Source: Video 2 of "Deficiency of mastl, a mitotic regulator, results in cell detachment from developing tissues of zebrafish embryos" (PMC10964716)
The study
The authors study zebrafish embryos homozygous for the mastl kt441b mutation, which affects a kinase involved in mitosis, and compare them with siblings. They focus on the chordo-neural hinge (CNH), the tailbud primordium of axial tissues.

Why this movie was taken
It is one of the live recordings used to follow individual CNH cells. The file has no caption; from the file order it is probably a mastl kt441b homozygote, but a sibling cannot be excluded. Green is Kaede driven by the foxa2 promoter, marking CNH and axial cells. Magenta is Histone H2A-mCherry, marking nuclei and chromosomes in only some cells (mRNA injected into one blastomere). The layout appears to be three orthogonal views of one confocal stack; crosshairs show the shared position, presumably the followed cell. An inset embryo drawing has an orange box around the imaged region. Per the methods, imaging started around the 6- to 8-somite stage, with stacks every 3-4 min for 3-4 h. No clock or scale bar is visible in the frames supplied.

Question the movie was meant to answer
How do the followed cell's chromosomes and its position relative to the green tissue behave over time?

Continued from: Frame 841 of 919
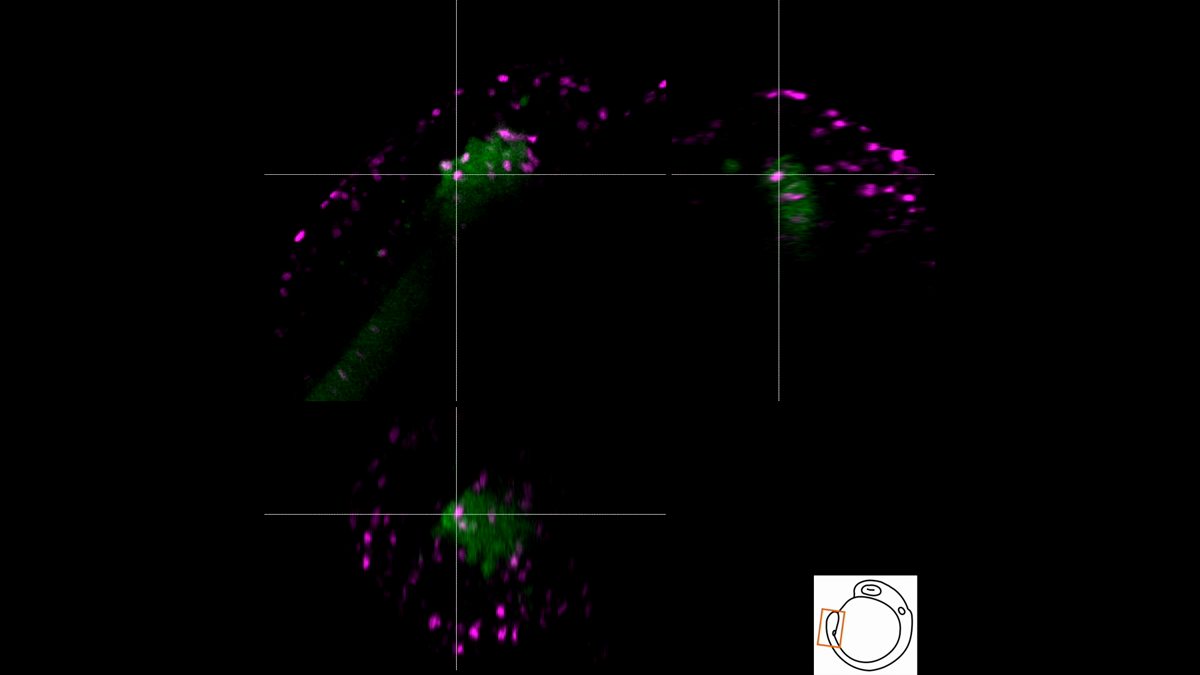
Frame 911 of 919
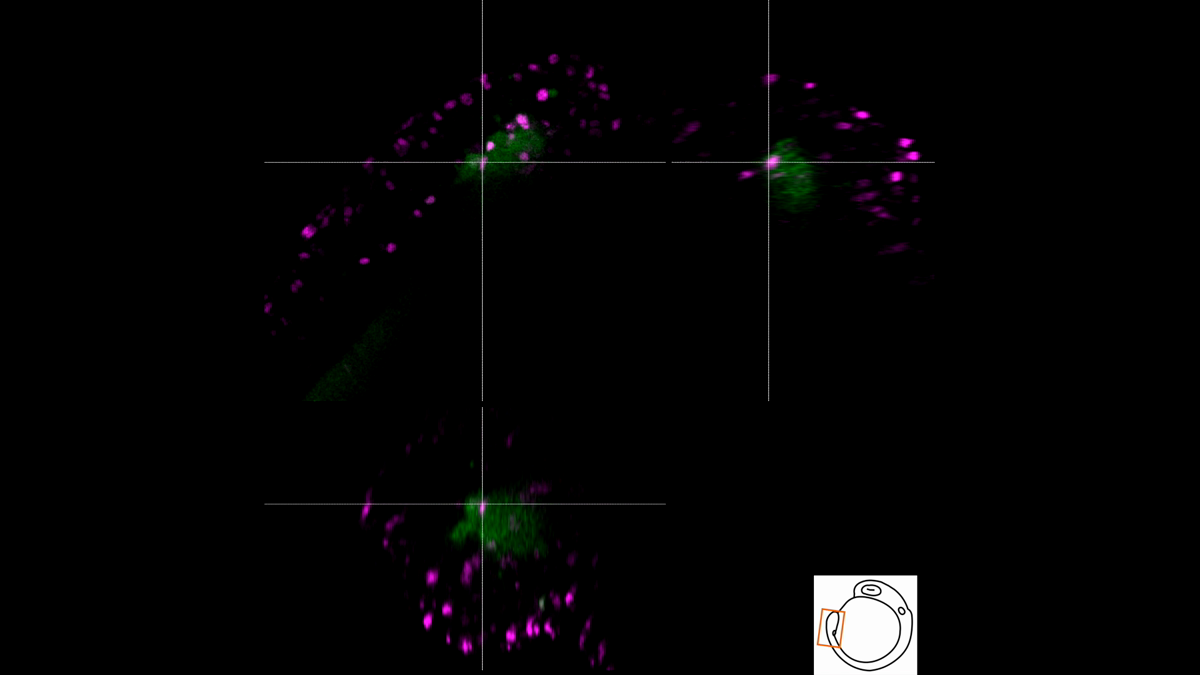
The followed cell keeps its place in the CNH but shifts from the interior toward its face, so re-adhesion has lasted without fixing its position. Its H2A-mCherry nucleus holds its depth for most of the interval, then steps outward late while the rod's face hardly moves. It ends inside the Kaede-positive margin in cross-section but at its very edge in the side view. It also gains slightly on the tip, so local rearrangement probably adds to carriage by the extending axis. The nucleus stretches in depth just before the step, which could mean squeezing between neighbours or overlap with one, leaving a tracking switch possible.

A Kaede-positive lobe projects more clearly from the lateral margin and persists, supporting loose cohesion there. Beyond the tip, a bright nucleus again lies beside a Kaede-positive body in the shallower plane, weakening my suggestion that they belong to different cells.

The probable sister remains outside the rod, trunkward and lateral, so the two products of the division at 51–60 end in different places. The followed chromatin stays one mass; no second division or fragmentation is seen after that early division.

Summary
The CNH supplies cells to the notochord and neighbouring midline tissues as the tail extends. foxa2-driven Kaede marks this axial tissue, while mosaic H2A-mCherry lets single cells be followed within it. The followed cell starts inside the axial rod (frame 1) and most likely divides at 51–60; the recording then follows one daughter. That daughter reaches the rod's margin, returns inward (81–131), then moves outward again (191). It emerges laterally with a Kaede rim (221–231), its gap from the rod fluctuates, then widens (271–361). From 471 to 631 it touches the axis loosely, among other small Kaede-positive cells. By 751 it lies inside Kaede-positive tissue, and at 911 it remains near the margin. A companion recording of the same embryo follows the probable sister, which leaves the rod earlier and is still outside at the end. Meanwhile the tail bends and extends, and trunkward notochord becomes transversely striped, consistent with cell stacking. Altered adhesion or crowding may drive the exit and return. Each stack is held for ten file frames, giving 92 stacks; at 3–4 min each that is about 4.5–6 h, longer than the stated 3–4 h, so I give times as frame numbers.

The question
Largely answered for position. The cell leaves the compact CNH (221–231), stays at or beyond its edge and rejoins it (751–911). Orthogonal views support a real displacement beyond shared tail movement, although tracking switches remain possible at 131, 751 and 911. For chromosomes, two chromatin sets flank the marked point at 51–60 and lead to the two nuclei followed separately. The sets look patchy, lobed and unequal in that section, so missegregation is possible but not shown. Afterwards the chromatin forms one compact mass with no second division or fragmentation. A division therefore precedes the exit of both probable daughters, but one lineage cannot show that a mitotic error caused it. The genotype is unconfirmed, so nothing here can be attributed to mastl.

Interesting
First, the probable sisters both leave the CNH, yet only one returns. The cell that returns may have kept enough adhesion or axial identity. I am moderately confident, because a labelled neighbour lay close at the division. In other work, cadherins are needed for zebrafish tailbud elongation (PMC2231375). Photoconverting Kaede in one dividing cell, with a membrane marker, and perturbing cadherin would test this.

Second, the early division may have segregated chromosomes unevenly. In mouse fibroblasts lacking Mastl, more than 90% of cells go through mitosis with anaphase bridges, against about 10% of controls (PMC5025047). H2A imaging every 30–60 seconds with kinetochore labels, and daughter DNA content compared between mutants and siblings, would test whether missegregation predicts exit.

Third, other Kaede-positive bodies lie outside the rod (231–301, 541, 911). One with a labelled nucleus at 271–301 is the probable sister, but the origin of the others is unknown. They could be displaced axial cells, dying cells, foxa2-expressing endoderm, or cells from Kupffer's vesicle, which disperse after it collapses (PMC12211557), if those carry the transgene. Backtracking, sox17 and notochord markers, and a caspase reporter would distinguish these.

